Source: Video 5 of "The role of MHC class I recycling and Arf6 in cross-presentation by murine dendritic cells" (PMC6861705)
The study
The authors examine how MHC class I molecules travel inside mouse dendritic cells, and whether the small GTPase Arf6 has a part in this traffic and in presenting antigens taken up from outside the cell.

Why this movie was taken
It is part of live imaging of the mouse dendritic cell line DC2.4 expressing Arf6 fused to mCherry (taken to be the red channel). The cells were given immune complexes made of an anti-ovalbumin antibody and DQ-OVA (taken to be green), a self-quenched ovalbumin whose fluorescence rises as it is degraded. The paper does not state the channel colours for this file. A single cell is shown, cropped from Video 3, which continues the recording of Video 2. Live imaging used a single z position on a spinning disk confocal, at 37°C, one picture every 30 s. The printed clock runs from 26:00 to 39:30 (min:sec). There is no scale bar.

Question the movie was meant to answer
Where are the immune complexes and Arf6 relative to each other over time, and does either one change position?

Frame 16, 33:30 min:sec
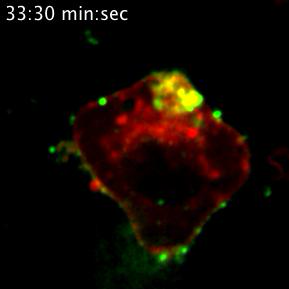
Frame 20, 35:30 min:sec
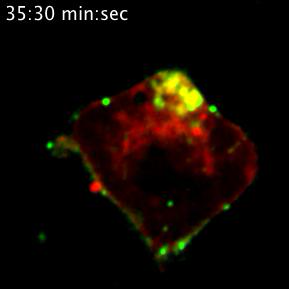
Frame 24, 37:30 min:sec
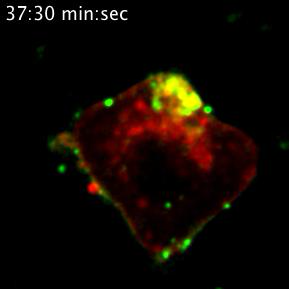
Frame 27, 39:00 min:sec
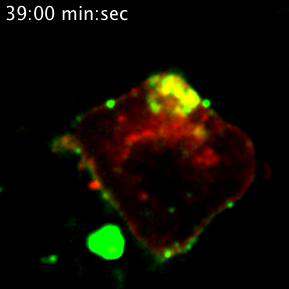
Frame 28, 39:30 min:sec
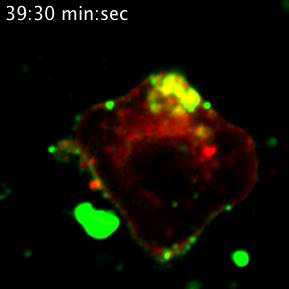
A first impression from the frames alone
When antigen meets the long-lived Arf6 spot, the resulting spot looks poorer in Arf6 than the spot it replaced. Seen: an Arf6 spot stands apart until 36:30 (frame 22). From 37:00 one spot carries both labels and no separate Arf6 spot remains. By eye its Arf6 signal is dimmer and more diffuse than that of the original spot. Inference: simple fusion should keep the Arf6 of both partners. A drop could mean Arf6 leaves the membrane as the compartment receives antigen, as happens with GTPase switching during endosome maturation. Alternatively, the original Arf6 spot may have moved off into the body forming just beside it, leaving only the antigen patch with weak Arf6. Bleaching, lower over minutes, seems too slow for a drop within 30 s. Focus could explain it.

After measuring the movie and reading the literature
Arf6 spot vanishes beside antigen; total Arf6 steady
In one event in one dendritic cell, a bright, compact Arf6 spot disappeared within 30 seconds as it met an antigen patch, yet the total Arf6 measured around both did not fall beyond normal variation, so complete loss of Arf6 from the site is unlikely but a partial loss cannot be ruled out.

What cannot be settled comes first. This is one event in one cell, in one focal plane, at 30 s steps. Overlap, fusion and break-up cannot be told apart, and Arf6 activity was not imaged.

The appearance the first reader described is real. A compact Arf6-mCherry spot sits on the nuclear side of the antigen cap from the start, with a faint DQ-OVA patch forming between them. They come within 5-9 pixels in frames 20-22. At 37:00 (frame 23) the bright spot is gone and a yellow patch lies there. The crop is clipped in red at the spot, so I measured the same cell in Video 3, where it is not. The peak falls from 208 to 146 in one frame and local contrast falls by more than half.

The proposed meaning, Arf6 leaving the membrane, is not supported. The reader's own test was that an unchanged sum would refute it. Between 36:30 and 37:00 summed Arf6 changes by -0.7 to +2.3% in hand-centred discs and +1.2 to +6.7% in registered ones. Simulated removal of a typical spot would drop these discs far beyond normal variation, about 3 SD; loss of half would be marginal, and less would be missed.

Some measurements are less kind. Against frame 21, frame 23 is 4-14% lower, and small discs stay 2-6% lower in frames 23-28 than in 17-22. The fall from 21 to 22 occurs with the spot intact, and 30-67% of control discs elsewhere in the cell fall more than this site. Red in the patch rises from 79 to 134 at the event, but it was already 122 in frame 21 and the haze nearby is almost as bright. Fine detail softens slightly from frame 23, although the cap and a surface bead keep their brightness.

The simplest account is that the compact Arf6 has spread into, over or beside the antigen patch, perhaps along red arms seen in frame 23. The neighbouring Arf6 body began to brighten before the spot vanished, so it need not have received it.

Even the link to antigen is unproven: 12% of 33 and 13% of 45 ended long-lived spots with no antigen nearby dropped as sharply. Eight automatic candidates in Videos 2 and 3 contained no comparable contact.

The paper reports contact between Arf6 and antigen and shows three stills of this kind, but not the fate of single spots. The nearest opened work shows ARF6 leaving macrophage phagosomes over minutes. What remains new is a single, ambiguous event.

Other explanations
1. Arf6 leaves the membrane on contact (GTPase switching): about 8% as the main cause. For: one-frame peak drop; 23 versus 21 deficit of about 2300-2500 units, a third of a typical spot. Against: that deficit is already present at frame 22 with the spot intact; full loss excluded at about 3 SD. Loss of up to about half is not firmly excluded.
2. The spot moved into the neighbouring body and the patch slid into the haze: about 15%. For: the body box, normalised, reads 1.05, 1.05, 1.16, 1.25 in frames 20-23. Against: the rise starts before the spot goes (0.93 in frame 19, 1.05 in frame 20), and small discs lose nothing between 22 and 23.
3. Focus or the spot leaving the plane: about 7%. For: fine-detail score falls from 3.2 to 2.8 and stays at 2.8-2.9 until frame 27; another small Arf6 spot fades in the same frame. Against: whole-cell red -1.7%, cap 95th percentile 200 to 199, surface bead peak 204 in both.
4. Bleaching: rejected; about 20% over the film, under 2% in this step.
5. Clipping or display: rejected; the drop is present unclipped in Video 3.
6. Coincidence with antigen: not excluded. Of ended long-lived spots with no antigen nearby, 12% of 33 (V3) and 13% of 45 (V2) fell to 55% or less of their contrast in one step.

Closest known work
Nearest opened: PMC4502309. In live RAW264 macrophages ARF6-CFP is recruited to zymosan phagocytic cups, peaks at about 3 min and dissociates from internalised phagosomes (images at 6 and 24 min), with transient ARF6 activation. Same: live Arf6 on antigen-type compartments in a phagocyte. Differs: loss from the uptake membrane over minutes, not a pre-existing Arf6 spot at contact; here no loss was measured. Left as new: one event of a long-lived Arf6 spot vanishing as a compact object beside antigen within 30 s.
PMC6861705 (source, opened): same cell; whole-compartment contact only.
PMC7793786 (not opened, abstract): IRAP/Rab14 storage endosomes recruited to nascent antigen compartments in dendritic cells; other markers.
PMC8353527 (not opened, abstract): ARF6-marked recycling tubules and their scission.

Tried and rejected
Bleaching and clipping as causes; global focus as sole cause. My first spot survey returned no output; its rerun mixed tracking breaks with real endings, so I used a revised survey. Its eight contact candidates were surface beads, cell-edge signal or saturated bright cells. My first erasure test used an over-large fitted spot (13498), so I replaced its limit with a 7500-unit test and control discs. A lower-left membrane landmark was missed by wrong coordinates and is not used. Video 1 has a raised green background and swollen, vacuolated cells later, so it was not scored. Video 7 shows a dense central overlap without a separable spot and patch. Searches on Arf6 hydrolysis and endosome fusion gave nothing closer.

